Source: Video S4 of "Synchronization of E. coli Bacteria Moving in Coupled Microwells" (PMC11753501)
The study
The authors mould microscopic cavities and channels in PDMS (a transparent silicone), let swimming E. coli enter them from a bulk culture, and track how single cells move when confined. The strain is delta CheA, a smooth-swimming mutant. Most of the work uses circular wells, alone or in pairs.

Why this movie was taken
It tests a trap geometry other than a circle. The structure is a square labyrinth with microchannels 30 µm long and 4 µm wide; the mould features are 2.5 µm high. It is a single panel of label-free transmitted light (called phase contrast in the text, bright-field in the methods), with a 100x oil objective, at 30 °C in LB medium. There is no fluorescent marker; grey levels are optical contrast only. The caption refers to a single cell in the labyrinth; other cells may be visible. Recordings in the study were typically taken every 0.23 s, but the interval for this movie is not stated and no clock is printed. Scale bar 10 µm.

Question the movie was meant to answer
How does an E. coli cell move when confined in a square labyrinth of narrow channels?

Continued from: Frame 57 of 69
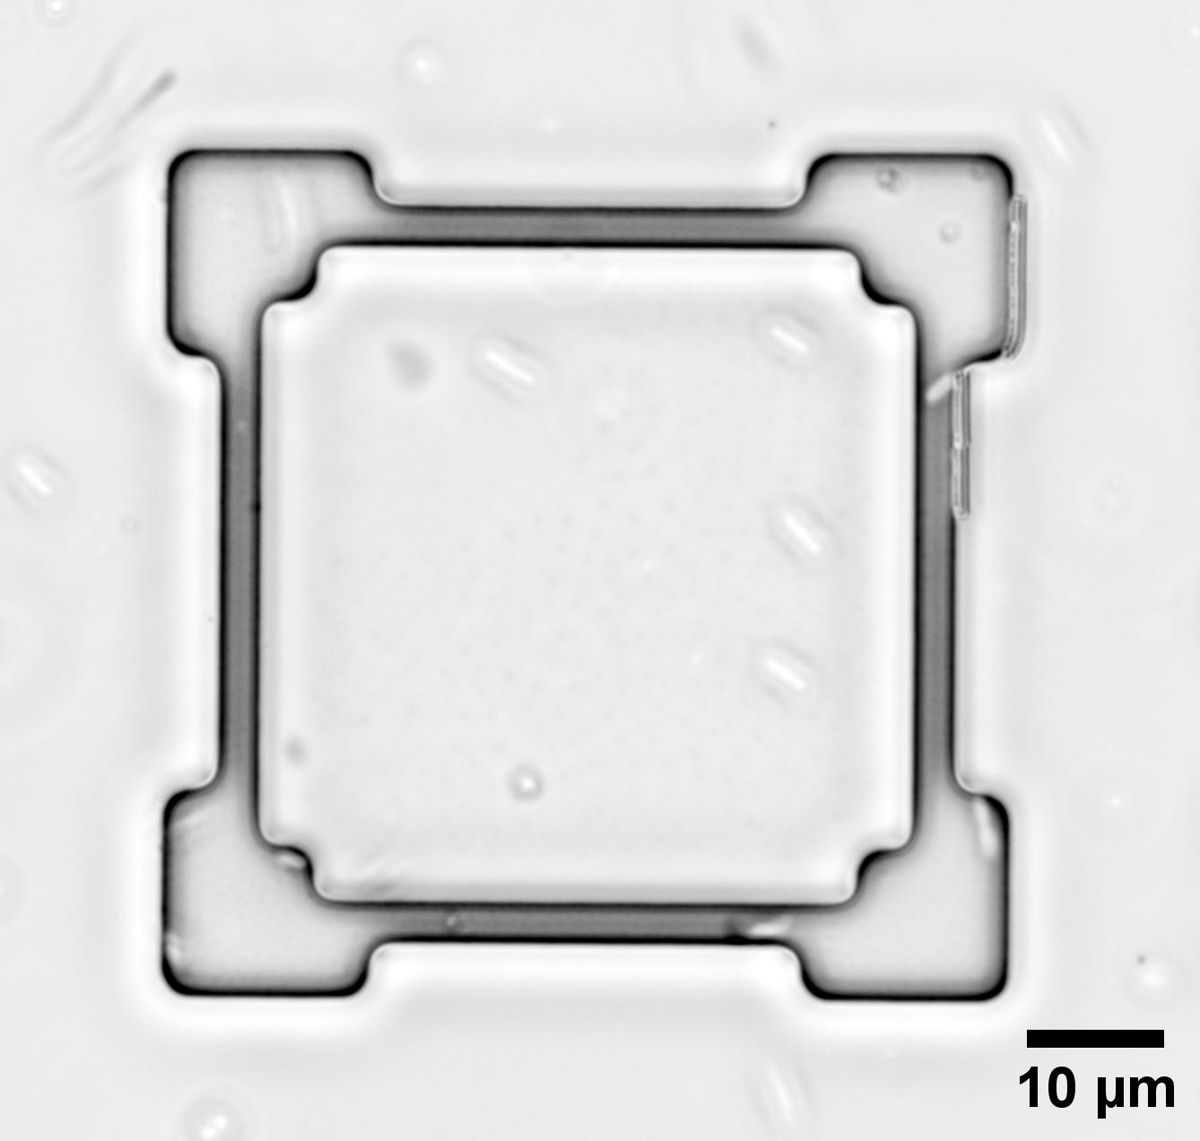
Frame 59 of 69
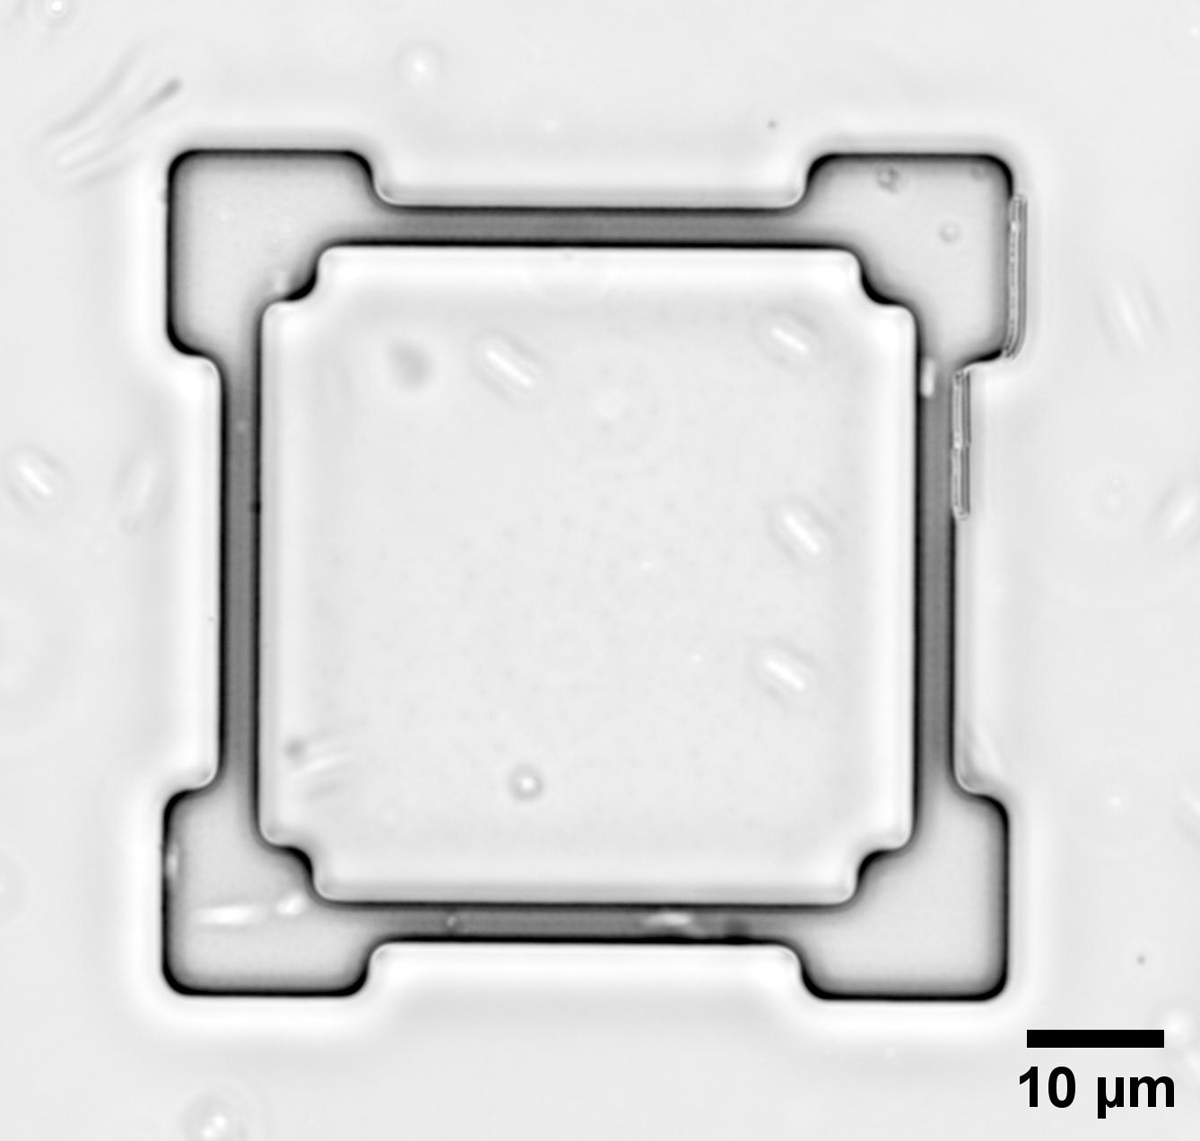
The slower smooth swimmer keeps running clockwise along the lower channel at about 3.5 µm per frame, while other cells probably join the circuit from above. A blurred rod over the island crosses the stepped corner into the lower-left chamber and sharpens; another sharpens in the upper-left chamber and swims to its island corner. The lower-right cell fades as it crosses the outer shoulder, so cells probably leave this way too.

The anticlockwise cell I placed heading toward the lower channel does not enter: it rotates through downward to obliquely outward, back into the chamber. Its right-hand curve probably continued, or the incoming rod deflected it.

Against the lower-left outer wall, the climber speeds from about 2.5 to 3.5 µm per frame as it aligns, as earlier wall-sliders did. The stalled right-channel cell pivots off the outer shoulder and aligns with the island wall, hardly advancing. If it is inside, this supports considerable reorientation there without a tumble; its new heading is unclear.

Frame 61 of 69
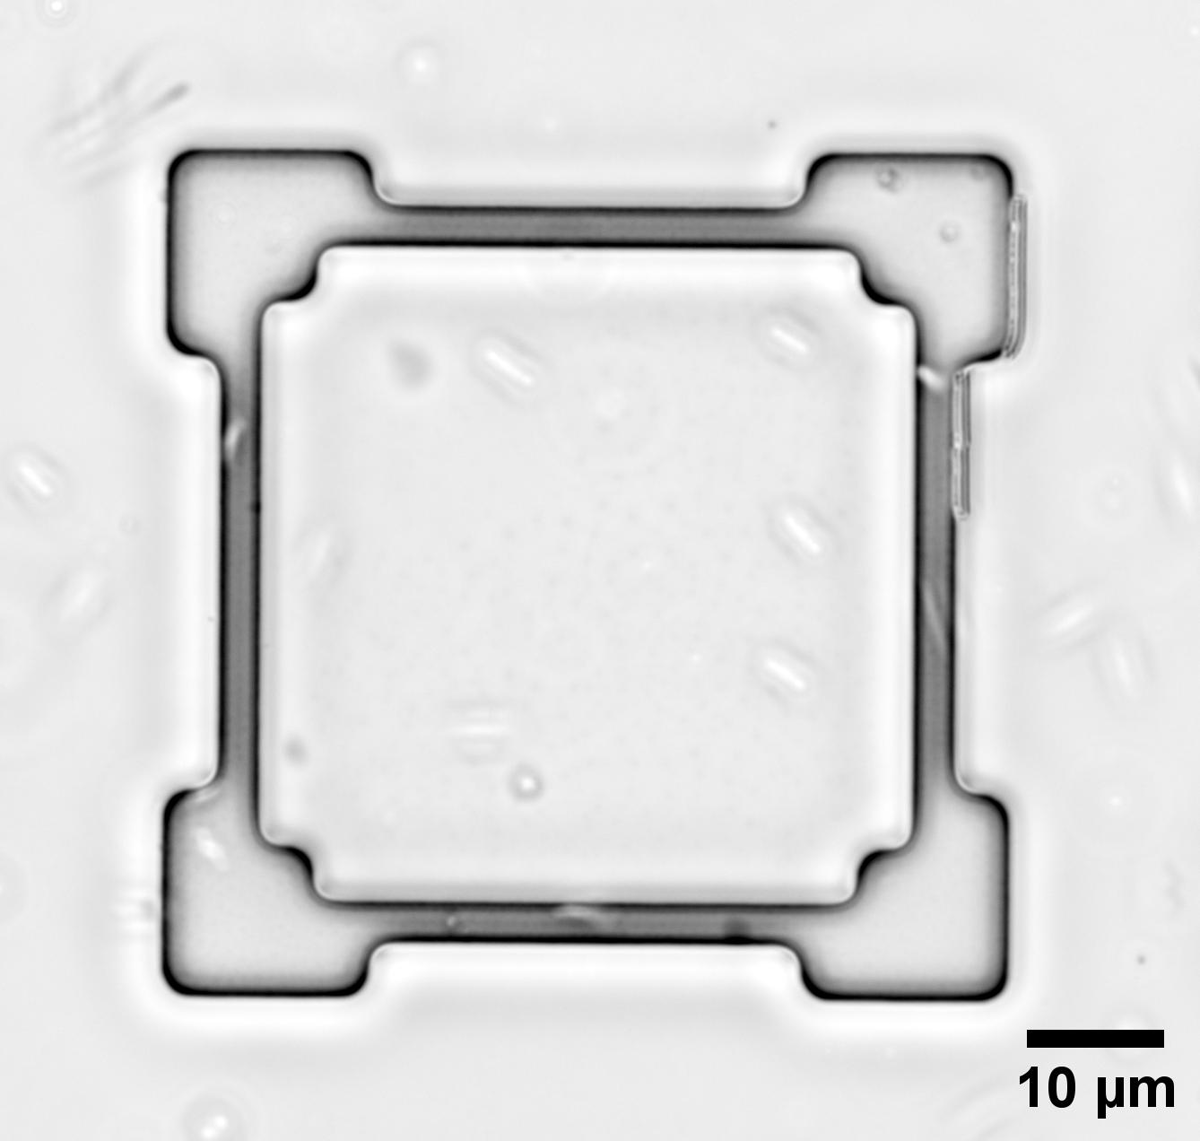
Curvature in open fluid, as well as wall contact, is turning the smooth swimmers. In the lower-left chamber, a cell leaves the island corner and arcs rightward, first outward and then up toward the left channel, at 3–4 µm per frame without touching the outer wall. This favours curved swimming near the floor or ceiling. The climber ahead of it rounds the outer corner onto the shoulder, slowing from about 4 to 2 µm per frame as the wall turns it.

The cell that sharpened in the upper-left chamber swings round the island corner into the left channel and starts down it, anticlockwise, so a cell arriving from above can be taken up by a channel.

The slower swimmer continues clockwise along the lower channel at 3.4 µm per frame, drifting to the island wall. Another rod crosses the lower-left chamber's outer wall undeflected and blurs, and one passes obliquely over the right channel's outer wall; both are probably above the labyrinth.

In the right channel, the cell I described as aligned with the island wall swings crosswise, then oblique, with little travel. One end is probably wedged or briefly stuck while the flagella keep pushing, so this was pivoting rather than lasting alignment.

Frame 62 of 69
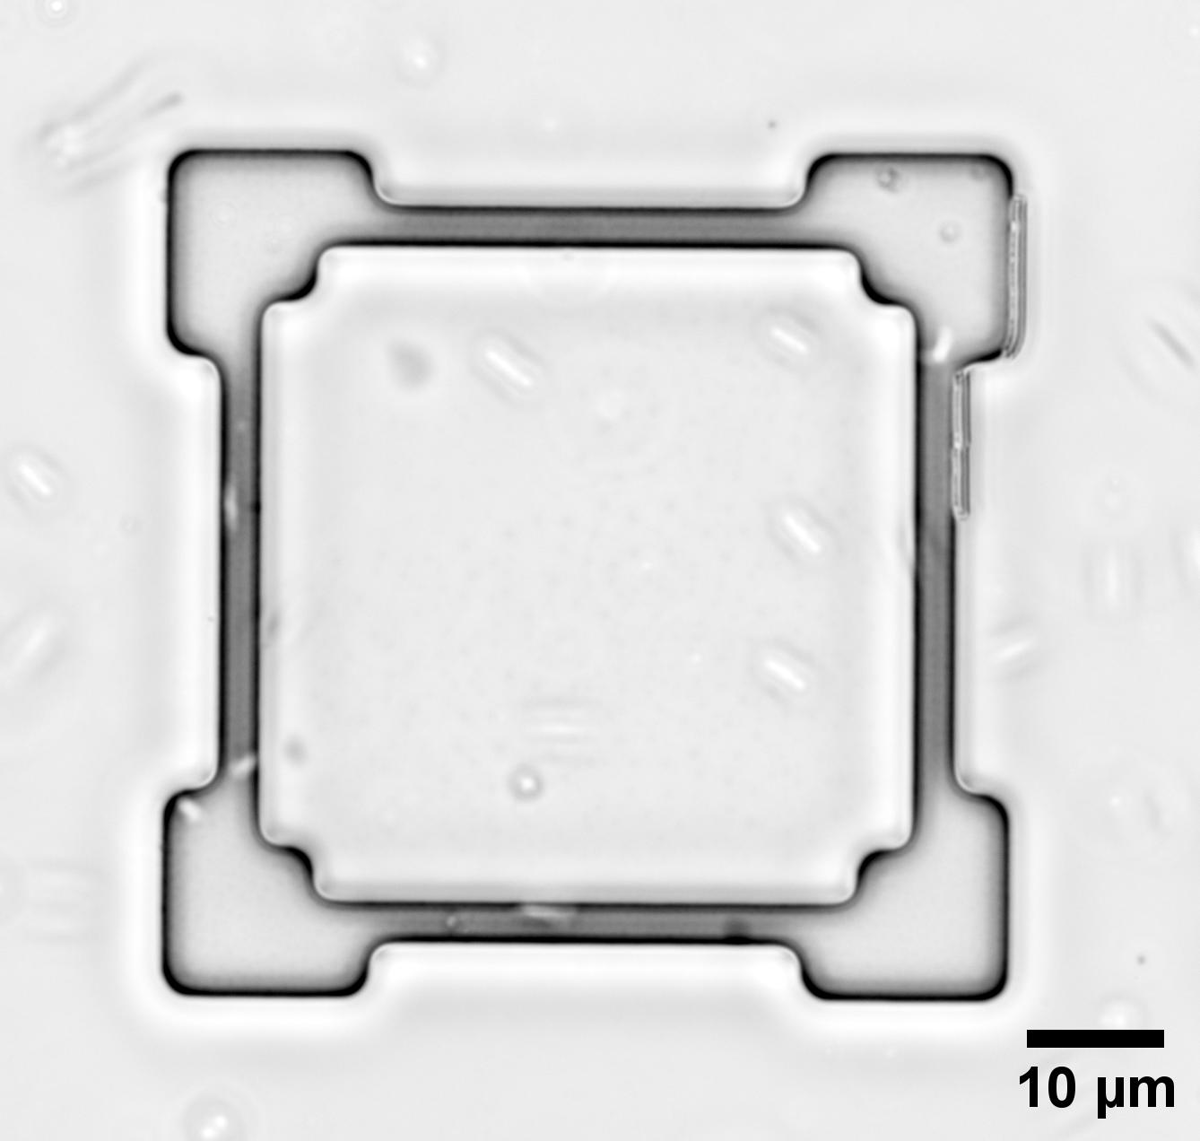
The right-channel swimmer moves on but may not be free: the cell that had been pivoting against the island wall swings nearly lengthwise and shifts about 2.5 µm into the mouth of the upper-right chamber. Its bundle probably kept pushing until rotation eased the obstruction, so its anticlockwise course is delayed rather than reversed.

At the lower-left shoulder, the leading cell leaves the wall and crosses about 4 µm obliquely into the left channel's mouth, meeting the island wall. The cell behind it ends its arc in the pocket beneath the shoulder.

The cell that entered through the upper-left chamber descends the left channel along the outer wall at about 4.5 µm per frame, anticlockwise. If the leading cell stays inside, the channel now holds opposing traffic, and their meeting could retest passing.

The slower swimmer continues clockwise along the lower channel's island wall, advancing about 2.5 µm; wall drag may contribute, but one step cannot establish slowing.

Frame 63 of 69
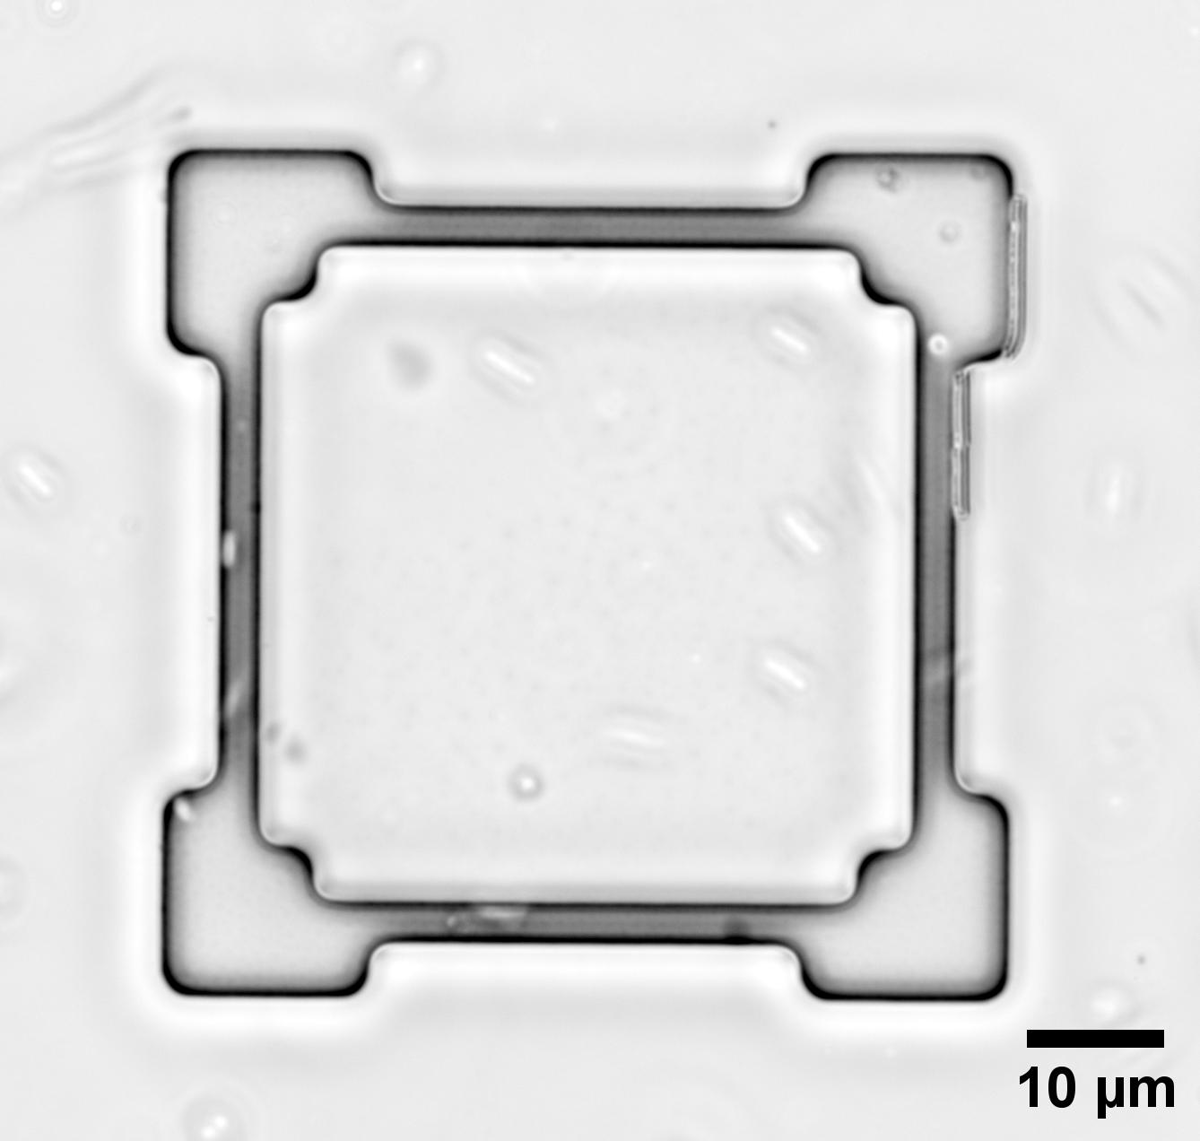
The right-channel cell has not escaped: it stays at the mouth of the upper-right chamber and now looks round. It has probably tipped nearly end-on to the viewer, pivoting about a stuck or wedged end while its motors still turn.

In the left channel, the descending cell advances about 3.3 µm along the outer wall. A rod lies roughly 11 µm below it, but may not be the climber. That cell may have continued obliquely over the island wall, where a dark spot now sits, while another overhead cell slanted into the channel. Both tilts fit this exchange, so opposing traffic is uncertain.

Beneath the lower-left shoulder, the pocket cell shifts only about 0.5 µm and steepens against the outer wall, probably pushing into it. The slower swimmer advances about 3 µm clockwise along the lower channel's island wall, so its previous shorter step was not lasting drag.

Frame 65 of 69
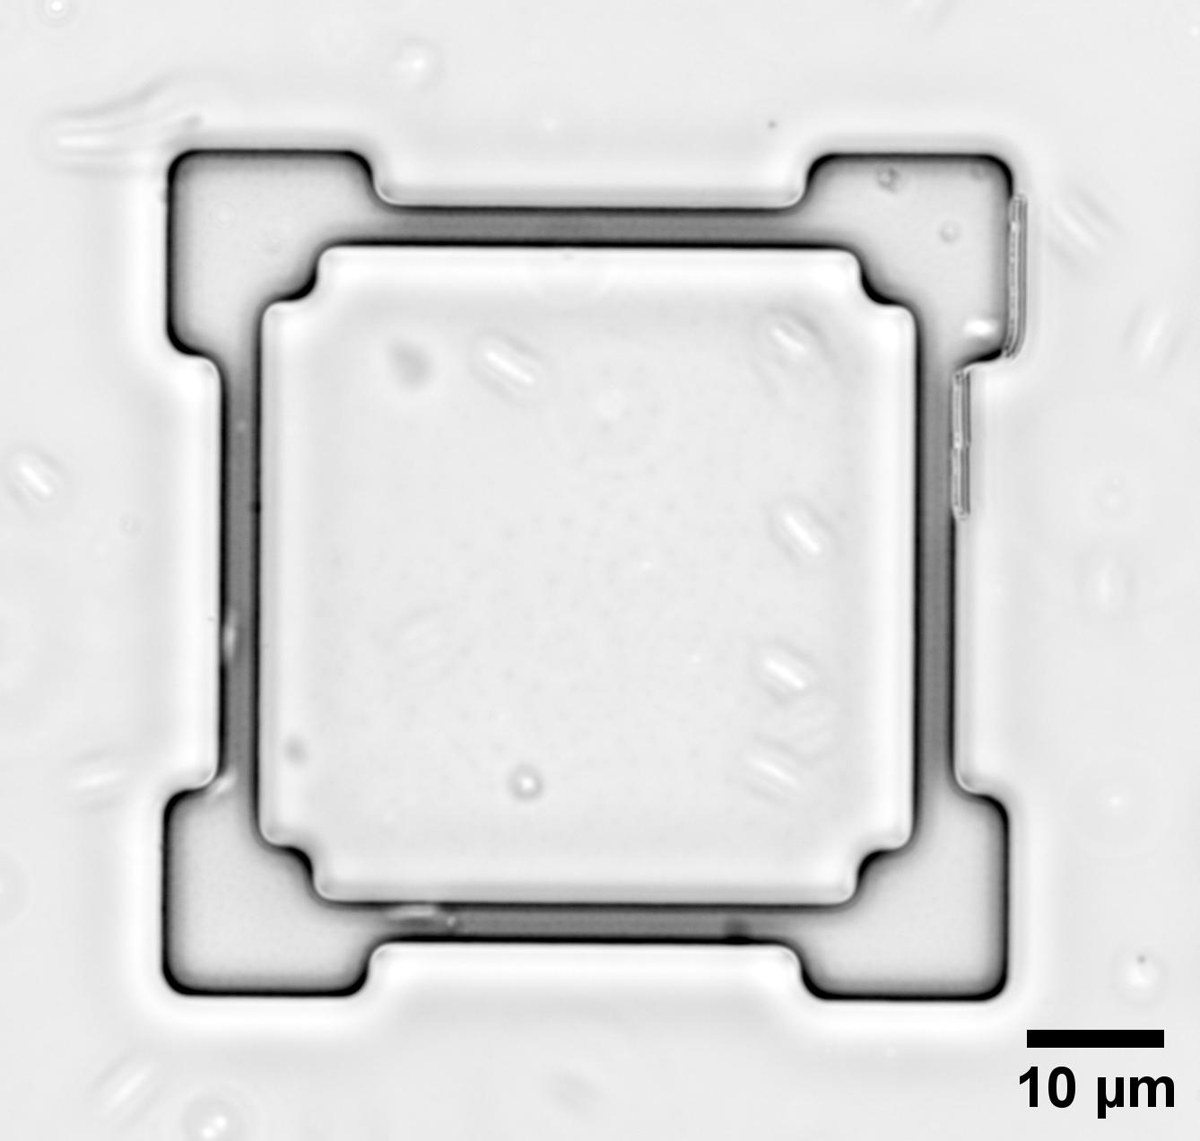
The stalled right-channel cell finally breaks away into the upper-right chamber, so the end-on pivot delayed it without holding it. It tips back into the imaging plane and moves about 3 µm outward, lying along the shoulder and facing the outer wall. Probably its motors turned throughout, and rotation freed the trapped end.

In the lower-left pocket, the other delayed cell swings off the outer wall and slides along the underside of the shoulder to the left channel's mouth, where it points obliquely toward the island rather than up the channel. The descending cell tilts and covers only 1–1.5 µm, then about 5 µm, and is now roughly 10 µm away: a possible test of passing. The rod previously below it disappears as a blurred rod continues beyond the outer wall, supporting an overhead crossing rather than opposing traffic.

The slower swimmer nears the lower channel's exit at about 3 µm per frame, passing a stationary speck without deflection, so small obstacles need not redirect a wall-aligned cell.

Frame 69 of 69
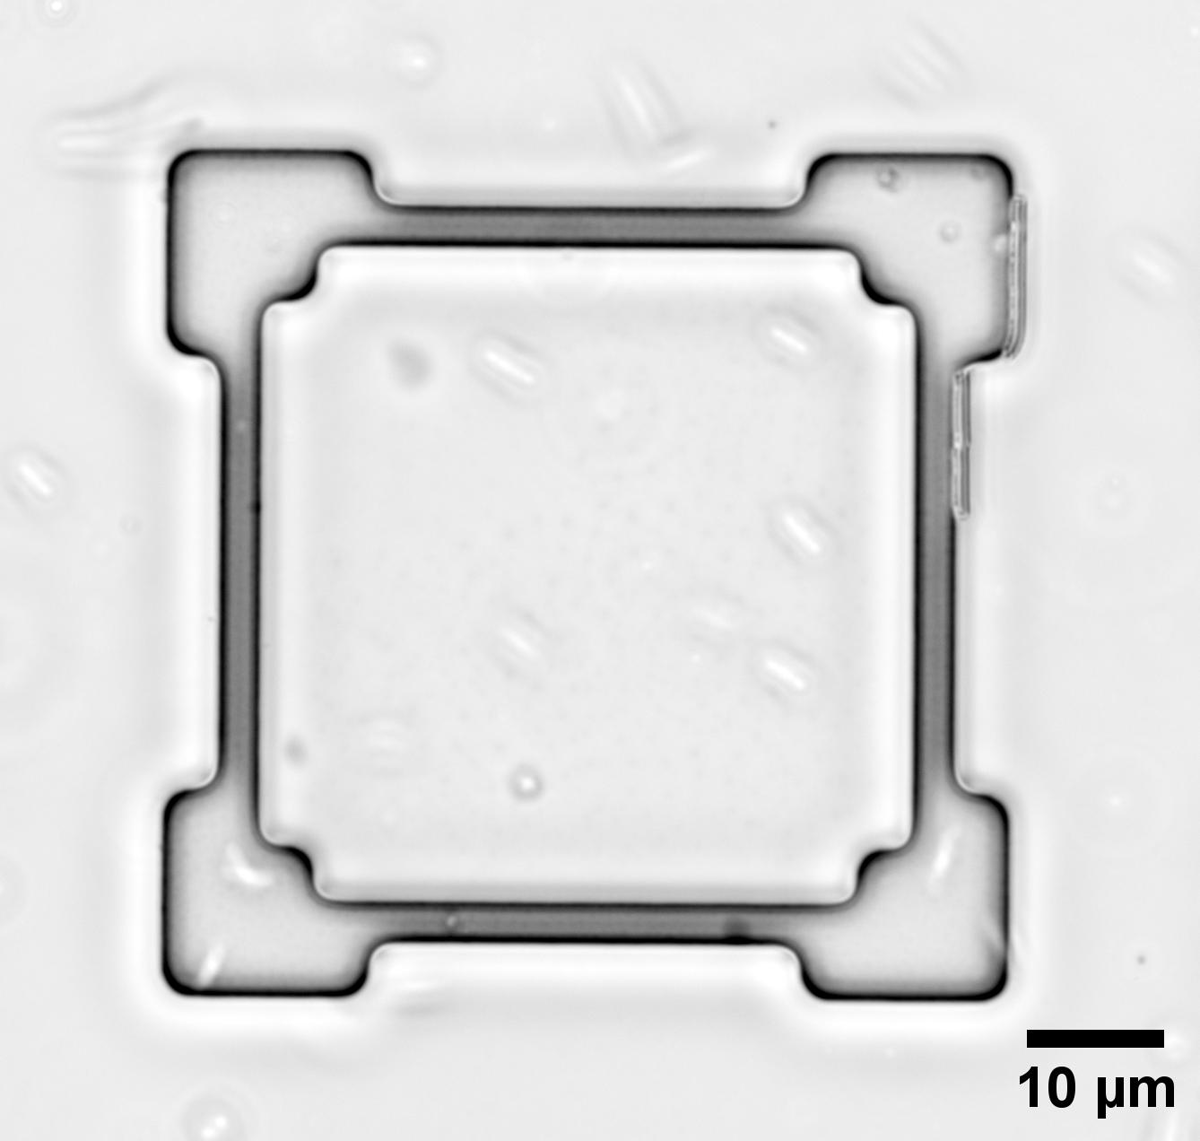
The slower smooth swimmer has almost closed a clockwise lap without a visible reversal. It exits the lower channel at 3–3.5 µm per frame, curves right near the stepped corner at a similar pace, and ends heading toward the left channel, not yet inside. Steady bundle thrust, a right-hand swimming bias and wall alignment together probably explain this persistence.

The descending cell enters the same chamber anticlockwise at 5–7 µm per frame and passes within about 3–4 µm of the swimmer without either turning back. With the bodies resolved side by side, this is the clearest passing in the movie, though in a chamber, where there is more room than in the left channel.

The pocket cell does not go up the left channel: it crosses the mouth to the island wall and a blurred rod then continues over the island, so it probably left the circuit. In the lower-right chamber, one rod sharpens after crossing the end wall and another after crossing the island corner. The freed upper-right cell slides anticlockwise up the outer wall at only about 2 µm per frame. The labyrinth thus guides cells without imposing direction or fully containing them.

